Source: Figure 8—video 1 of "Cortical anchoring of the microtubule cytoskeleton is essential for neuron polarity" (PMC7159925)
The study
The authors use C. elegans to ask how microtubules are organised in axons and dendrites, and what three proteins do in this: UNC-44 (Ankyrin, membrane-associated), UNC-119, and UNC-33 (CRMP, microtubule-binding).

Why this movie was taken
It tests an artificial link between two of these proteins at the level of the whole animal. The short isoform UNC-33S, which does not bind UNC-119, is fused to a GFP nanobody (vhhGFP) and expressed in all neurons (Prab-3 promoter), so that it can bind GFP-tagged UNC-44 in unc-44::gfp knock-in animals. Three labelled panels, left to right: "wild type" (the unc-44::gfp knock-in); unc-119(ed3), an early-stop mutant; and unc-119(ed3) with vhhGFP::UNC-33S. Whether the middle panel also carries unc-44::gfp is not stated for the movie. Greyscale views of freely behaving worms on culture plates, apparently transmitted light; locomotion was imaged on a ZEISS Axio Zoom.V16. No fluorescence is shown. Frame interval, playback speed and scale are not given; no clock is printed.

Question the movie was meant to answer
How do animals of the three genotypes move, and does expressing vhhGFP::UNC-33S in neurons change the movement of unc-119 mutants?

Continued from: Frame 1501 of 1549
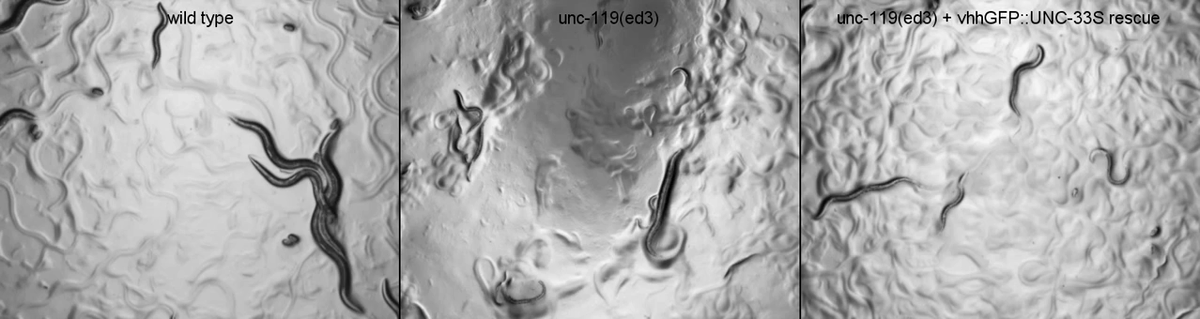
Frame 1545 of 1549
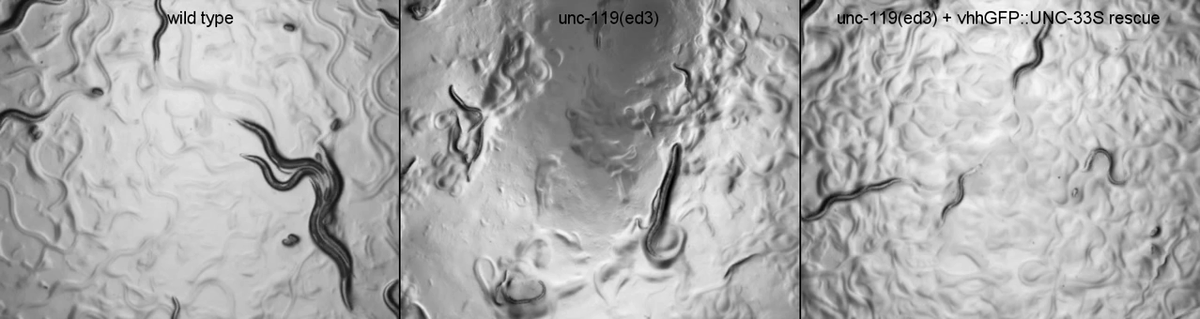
The vhhGFP::UNC-33S worm at the upper edge finishes its turn by crawling forward. Its hooked head swings over and pushes out of view, while the bends behind stay nearly fixed on the lawn and the body threads through them, covering roughly a third of its length. The smaller worm beside it, which had only curled its tip, swings that end across and starts to creep forward; another slides slightly along its own path.

In the wild type, an edge adult slides back in and flexes its leading end, an animal appears at the lower edge, and one clustered adult draws its end inward. The small unc-119 mutant bends its free end while its rear stays in the patch. The large one ends the movie nearly straight, with only its tail still curved in the old hook. It has slid forward by only about a third of its length in the whole movie, a distance the better crawlers in the other panels cover many times faster.

Overall, neurons carrying the fusion support propagated, reversible waves without UNC-119. Tethering UNC-33S to Ankyrin probably explains this, but the movie lacks an untethered UNC-33S control, shows no microtubules, and samples few animals.

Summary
*C. elegans* crawls by passing alternating bends along its body. This needs neurons whose microtubules keep axons and dendrites working; UNC-44, UNC-119 and UNC-33 probably help anchor them. Wild-type worms propagated smooth waves from frame 1 to about 313. The juvenile also reversed, turned and went forward again (about 331–541). Several adults then gathered side by side (661–1545) and travelled less, while the juvenile and edge adults still crawled.

The unc-119 mutants flexed but hardly travelled. The large one held a deep hook until about frame 740, then slid slowly along it until the hook was mostly an empty groove (841–1545). It moved about a third of a body length in the whole movie. A smaller one threaded its body around tight loops of its own and stayed in one patch, with other bodies overlapping it.

Worms with vhhGFP::UNC-33S crawled from about frame 105, reversed briefly and restarted (385–593), then several reversed, turned and set off on new headings (790–1545).

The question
The movie answers the movement question fairly clearly, but the mechanism only partly. Wild-type worms crawl with travelling waves, though they also dwell and reverse. The visible unc-119 mutants bend, creep or circle and barely gain ground: the large one covered about 0.3 body lengths in 1545 frames. A worm with vhhGFP::UNC-33S covered about 0.9 in 100 frames (421–521), and a wild-type crawler about 0.5 per 100 early on. These rates assume the three panels play at the same speed, which is not stated. Several worms with the fusion crawl with propagated waves (313, 521–741) and can reverse and turn (790–1077, 1353–1545). Expression is therefore associated with strongly improved locomotion. Whether rescue is complete cannot be judged without calibrated speeds, matched ages and more animals. The movie also lacks UNC-33S without the nanobody and fusion animals without UNC-44::GFP, so it cannot show that tethering causes the improvement.

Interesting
1. The mutants' bodies still follow their own paths, slowly in the large one (740–1545) and in tight circles in a smaller one (1–640, 957–1501). Wave propagation may thus be weakened and misdirected without UNC-119 rather than absent. I am confident of the large worm's displacement, less so of the smaller one's path, because bodies overlap, and the cause is a guess. Midline tracking with muscle and motor-neuron calcium imaging could test this.

2. One rescued worm runs reversal, turn and forward crawling twice (790–1077, 1353–1545), and the wild-type juvenile does the same (331–541). The link may support interneuron as well as motor-neuron function. The sequences are clear, but their neuronal basis is a guess. Expressing the fusion only in motor neurons or only in command interneurons would test it.

3. Three rescued worms begin reversing within about 50 frames of each other (790–840). A tap on the plate makes worms back up briefly in other work [PMC3750945], so they may have felt a common vibration, which would mean touch sensing also works in them. My confidence is low, since no stimulus is recorded and a fourth worm kept going forward. Controlled taps on all three genotypes would test this.

